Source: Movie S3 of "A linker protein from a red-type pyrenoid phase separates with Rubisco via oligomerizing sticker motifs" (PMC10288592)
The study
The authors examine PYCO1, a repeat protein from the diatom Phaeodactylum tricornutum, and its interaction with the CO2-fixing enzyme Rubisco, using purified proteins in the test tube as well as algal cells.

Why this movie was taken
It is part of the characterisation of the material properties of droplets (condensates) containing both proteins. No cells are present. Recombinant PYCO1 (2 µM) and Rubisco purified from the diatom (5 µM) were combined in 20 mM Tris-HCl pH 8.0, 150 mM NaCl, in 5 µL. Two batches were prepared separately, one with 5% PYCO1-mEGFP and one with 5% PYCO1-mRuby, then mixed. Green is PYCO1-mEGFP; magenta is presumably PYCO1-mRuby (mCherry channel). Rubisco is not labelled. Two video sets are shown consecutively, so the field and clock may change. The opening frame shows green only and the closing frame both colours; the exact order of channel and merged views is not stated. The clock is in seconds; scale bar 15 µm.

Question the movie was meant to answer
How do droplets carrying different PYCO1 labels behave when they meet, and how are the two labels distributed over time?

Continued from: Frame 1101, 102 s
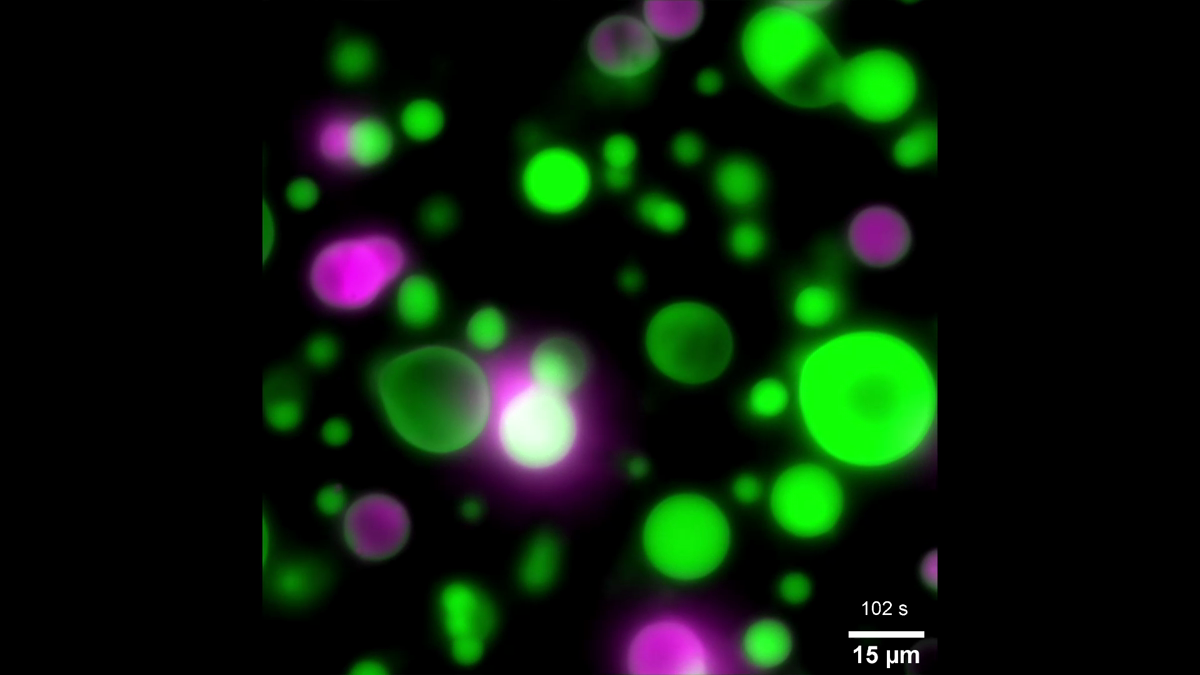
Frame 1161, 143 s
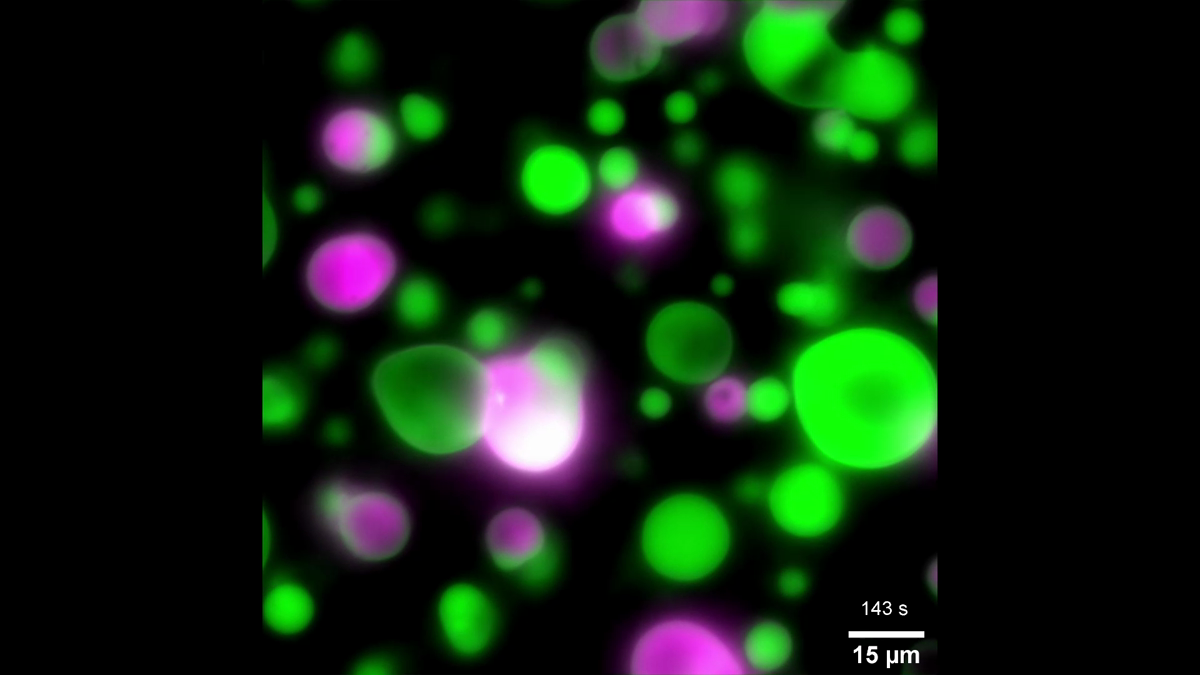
Surface tension is reshaping the PYCO1–Rubisco droplets in under a minute, while PYCO1 crosses between labels far more slowly. A two-lobed mRuby body about 21 µm long smooths into a plump ellipse over these 41 s, its length-to-width ratio falling from 1.36 to 1.18. A lumpy mEGFP cluster becomes a smooth ellipse, and a small mEGFP capsule rounds by about 122 s. The mixed-label pair at upper left closes into one nearly round outline about 14 µm across, yet keeps a clear mRuby–mEGFP border, so coalescence again probably precedes mixing. In the upper chain the neck widens, but its dim band persists.

The second batch is still settling. Beside the rounded capsule, mRuby appears as haze at 128 s and as a distinct droplet by 134 s. The central halo likewise tightens into an mRuby-rich body, supporting an out-of-focus droplet above. It now shares an outline with the bright mEGFP droplet and abuts the teardrop, but overlap in depth could still mimic fusion and mixing there.

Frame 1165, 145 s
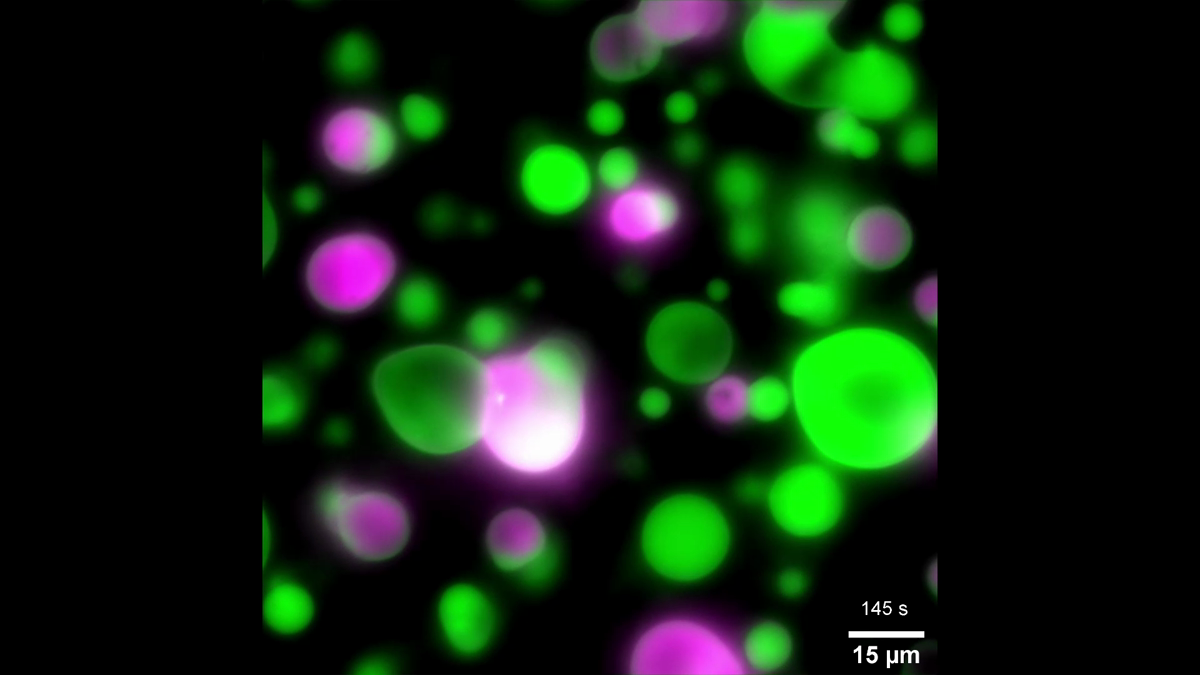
A large mEGFP-bearing PYCO1–Rubisco droplet is probably sinking toward the focal plane. Only faint haze lay beside the rimmed mRuby droplet at 143 s. Two seconds later it is a much brighter, edgeless glow over 10 µm wide. Dense droplets this size could plausibly sink several micrometres per second, whereas fresh condensation or fusion would not be expected to produce such a blurred body so suddenly. Condensate rich in mEGFP is therefore still arriving, not just the mRuby batch. The mRuby droplet's rim gains mEGFP signal mainly on the side facing the glow, so this is probably overlapping light rather than PYCO1 uptake.

Small droplets remain mobile: one shifts about a micrometre toward the dim, dark-centred droplet without joining it. Near the upper chain, a dual-labelled droplet and its small mEGFP neighbour draw closer and the gap between them fills, perhaps starting fusion, though overlap in depth is possible.

The large fused bodies and their label borders hold still, as expected over 2 s.

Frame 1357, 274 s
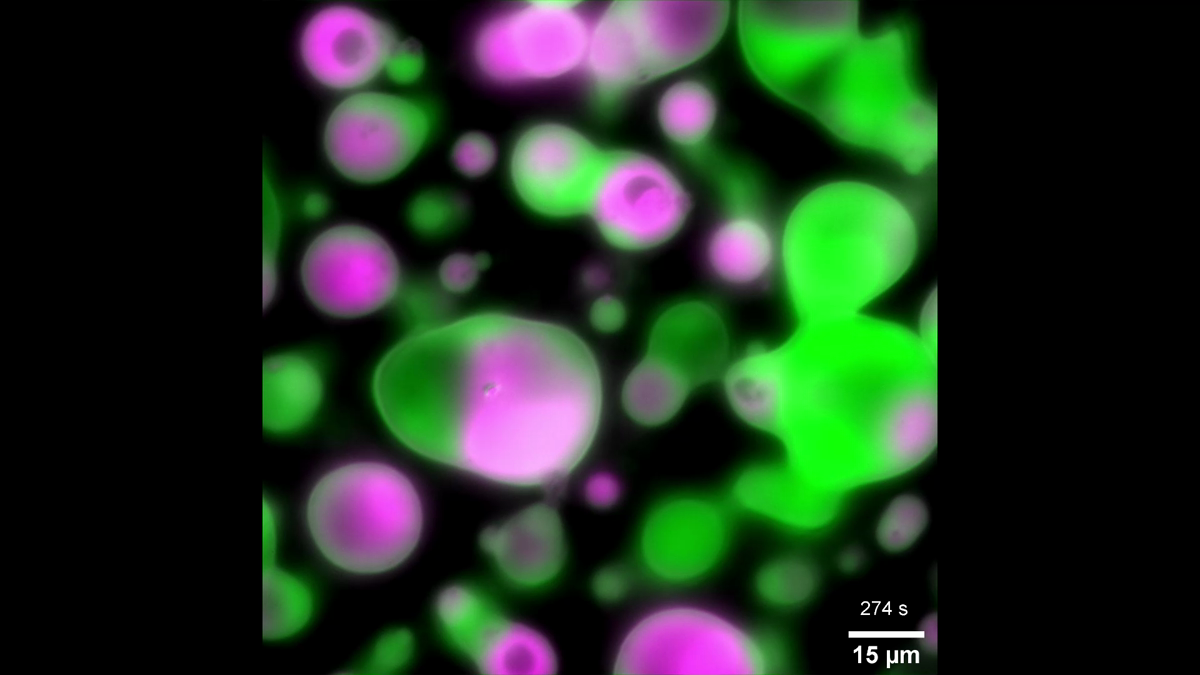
Coalescence now builds PYCO1–Rubisco droplets into large networks while many internal label borders survive. The mEGFP glow sharpens into a droplet by 168 s, confirming sinking, and joins the rimmed mRuby droplet. They form one egg by 208 s, then a small mEGFP droplet bridges them to the largest body, where the neck still widens at 274 s.

The central teardrop and mRuby-rich body close into one smooth outline, so that was true fusion rather than overlap, yet their border persists. The smaller upper-left mixed droplet loses its sharp border by about 190 s, consistent with shorter diffusion distances. The left mRuby droplet rounds and gains an mEGFP rim without visible fusion, probably through exchange with solution. Another, below it, takes in a dim neighbour by about 190 s and keeps widening, from about 14 to 24 µm, probably by settling or merging with out-of-focus condensate.

Several mRuby droplets show sharply bounded dark cores, one within 20 s of appearing. This favours buffer-filled cavities or poorly labelled inclusions over bleaching alone.

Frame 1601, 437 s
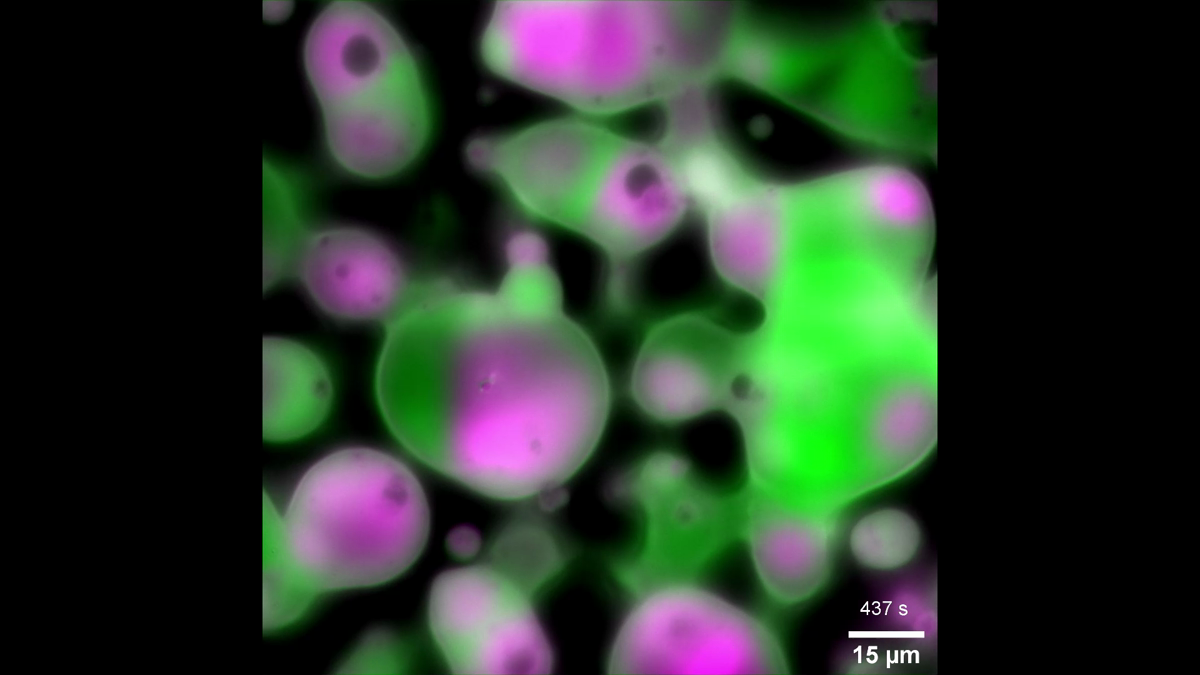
Surface tension is drawing the PYCO1–Rubisco droplets into a nearly continuous network, still ahead of internal mixing. The neck in the largest mEGFP body broadens into a thick column, and an mRuby droplet touching it at 300 s fuses by about 357 s but stays a distinct patch. The central two-label body goes from egg-shaped to nearly round, about 45 µm across. The bright–dim step within its mRuby part is now a gradient, yet its border with the mRuby-poor side has hardly widened.

Small additions mix faster: a 6 µm mRuby droplet joining the neighbouring dim pair at about 300 s has mostly faded into that lobe by 360 s, as short diffusion distances predict. A second, dual-labelled droplet then enters the same lobe at about 375–385 s and is a broad patch by 437 s. Conversely, a round mEGFP droplet below becomes irregular as neighbours join, probably pulled by their bridges or wetting the floor.

The upper-left dark core stays sharp and about 7 µm wide through fusion, and similar spots appear even in an mEGFP-rich droplet. Both labels are depleted there, favouring buffer-filled cavities or inclusions. These sharp-edged cores differ from the diffuse, gradually darkening ones in the first sample, where bleaching with slow refilling remains plausible.

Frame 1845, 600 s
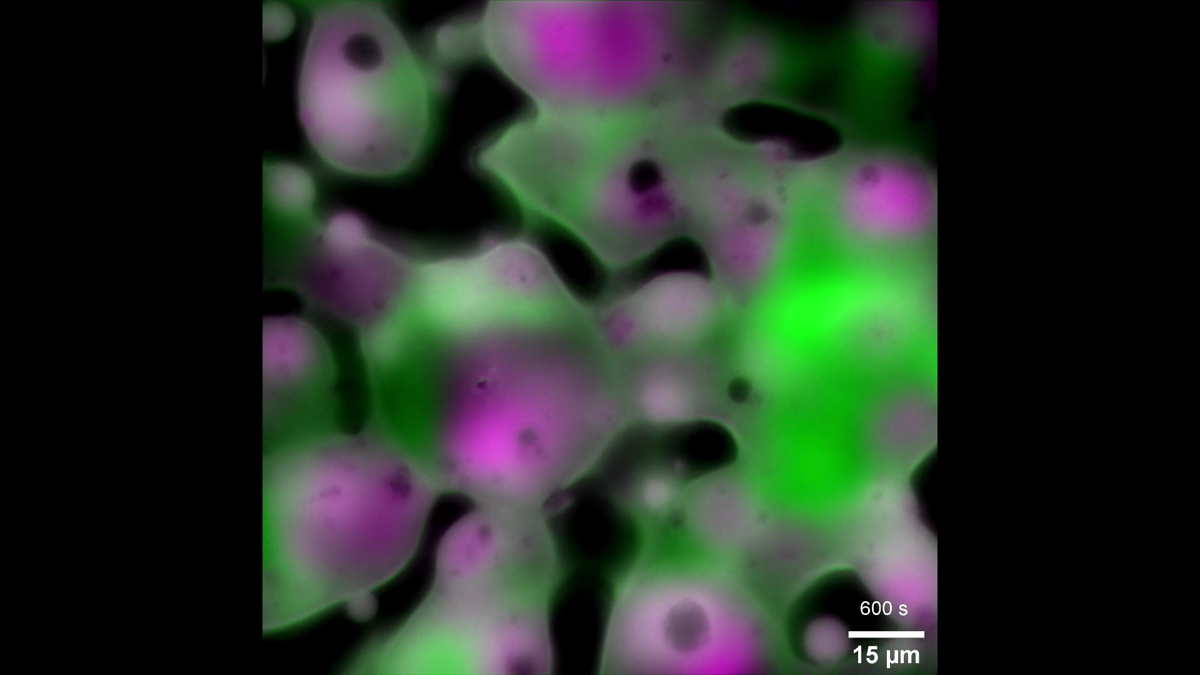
PYCO1–Rubisco condensate is changing from separate droplets into a nearly continuous layer, leaving buffer in smooth-edged pockets. The central two-label body meets the dim lobe of the largest mEGFP network by about 517 s, and the junction widens until their outlines merge. It fuses with bodies below too, losing its round shape, probably because its neighbours pull on it and wet the floor.

Shape still relaxes before labels mix. The small mEGFP knob on the central body sinks into a shoulder by 517 s, yet persists at 600 s as an mEGFP-rich band under an mRuby cap. The mRuby-poor side also survives, with a border no more than a micrometre or two wider. The upper-left body becomes a smooth egg after a dual-labelled droplet lands on its flank at about 457 s and merges. That addition spreads into a broad patch, but one side is still richer in mRuby at 600 s. Both labels fade across the field meanwhile, probably by bleaching.

A dark core in the lower mRuby-rich droplet goes from faint to sharp, about 9 µm wide. Buffer-filled cavities may be growing or merging inside, though one drifting into focus would look similar.

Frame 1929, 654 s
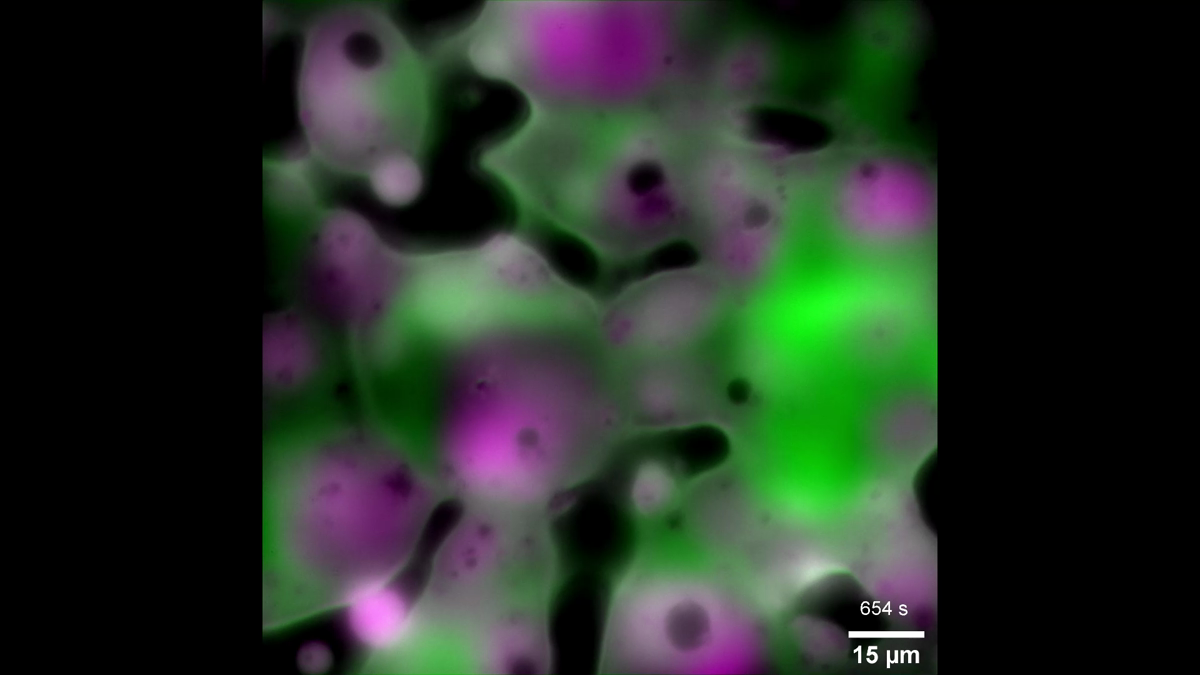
PYCO1–Rubisco condensate is closing its remaining buffer gaps, as surface tension reduces the interface and new droplets add material. The narrow channel left of the central body shrinks to a thin seam by about 646 s. A spot roughly 3 µm wide, already the darkest part of the channel near the start of this interval, stays dark while the rest fills in. It may be trapped buffer, one way the dark cavities could form, but condensate above or below blurs the view and the spot could have been there before. The pocket at upper right also shortens from about 25 to 16 µm.

Small droplets merge quickly: one on the lower-left body disappears into its outline by 629 s, and the knob on the left body loses its neck. An mRuby-rich droplet then sharpens beside the lower-left body from 637 s, and a dual-labelled one appears against the upper-left egg, so condensate is still settling. Neither has clearly fused.

The central mRuby gradient and the largest dark cores barely change, so mixing across large bodies and loss of big cavities remain slower than small fusions.

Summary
PYCO1 and Rubisco condense into viscous droplets, probably held together by many weak, reversible bonds. Surface tension drives fusion and rounding, while PYCO1 moves slowly inside and probably exchanges with solution.

In the first sample, round mEGFP droplets are present at 0 s and mRuby droplets appear from about 31 s, probably as the second batch settles. An mRuby and an mEGFP droplet neck by 216 s and form a smooth capsule by 324 s. By 444 s, fusion links droplets into chains faster than they round, and the capsule's label border persists to 624 s.

The second sample is denser. Two 8 µm mEGFP droplets touch by 37 s and are nearly round by 102 s. A two-label body closes into one outline by 274 s and is nearly round, about 45 µm across, by 437 s. By 600–654 s the condensates form a nearly continuous layer around buffer pockets, probably helped by settling and wetting of the floor. PYCO1-only condensates in the companion movie also stay out of round for minutes after joining.

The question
The movie clearly shows that droplets carrying different PYCO1 labels fuse, as liquids do: necks form and outlines smooth within tens of seconds to minutes. It answers how the labels distribute only partly. They stay in separate regions after fusion, then mix slowly, faster in small bodies. In the first sample, an 8 µm droplet is nearly even by 324 s, while the central capsule's border widens only from about 1.3 to 3.3 µm between 216 and 624 s. In the second, the border with the mRuby-poor side of the central body widens only from about 6–8 to 7–9 µm between 274 and 654 s. Read as diffusion, these suggest roughly 0.01 µm²/s or less for PYCO1. In half-bleached droplets the green-algal linker EPYC1 recovers with a half-time near 22 s (PMC11570498), so PYCO1 may be slower, though droplet sizes may differ. Focus, overlap, display saturation and fading of both labels make any rate rough, large bodies never finish mixing, and Rubisco is unlabelled.

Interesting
Sharp dark cores lack both labels and persist through fusion (274–654 s). In the upper-left one both labels fall to about a quarter to a third of their surroundings by 600 s. They could be trapped buffer or PYCO1-poor inclusions, perhaps Rubisco-rich. I lean weakly toward buffer: a closing channel keeps a dark spot at 646 s, although that spot was already visible earlier. Z-stacks with labelled Rubisco and an inert dye would distinguish these.

An isolated 11 µm mRuby droplet in the first sample gains an mEGFP rim that thickens inward from about 160 s, while its core stays nearly free of mEGFP for minutes. This suggests exchange with solution limited by slow internal diffusion; the dim rimmed droplets in the second sample (0 s) fit too. Confidence is moderate, because some isolated mEGFP droplets gain no visible mRuby in return, perhaps because weak mRuby is cut off by the display. Adding PYCO1-mEGFP to unlabelled droplets, with free mEGFP as control, then bleaching whole droplets and small interior spots, would test this.

Neighbouring droplets differ greatly in mEGFP before mRuby is seen, with sharp bright–dim borders. Labelled PYCO1 may have mixed incompletely before condensing, or PYCO1:Rubisco ratios may vary. The unevenness is clear but its cause is not. Premixing labelled and unlabelled PYCO1 thoroughly, then imaging labelled Rubisco alongside, would separate these.

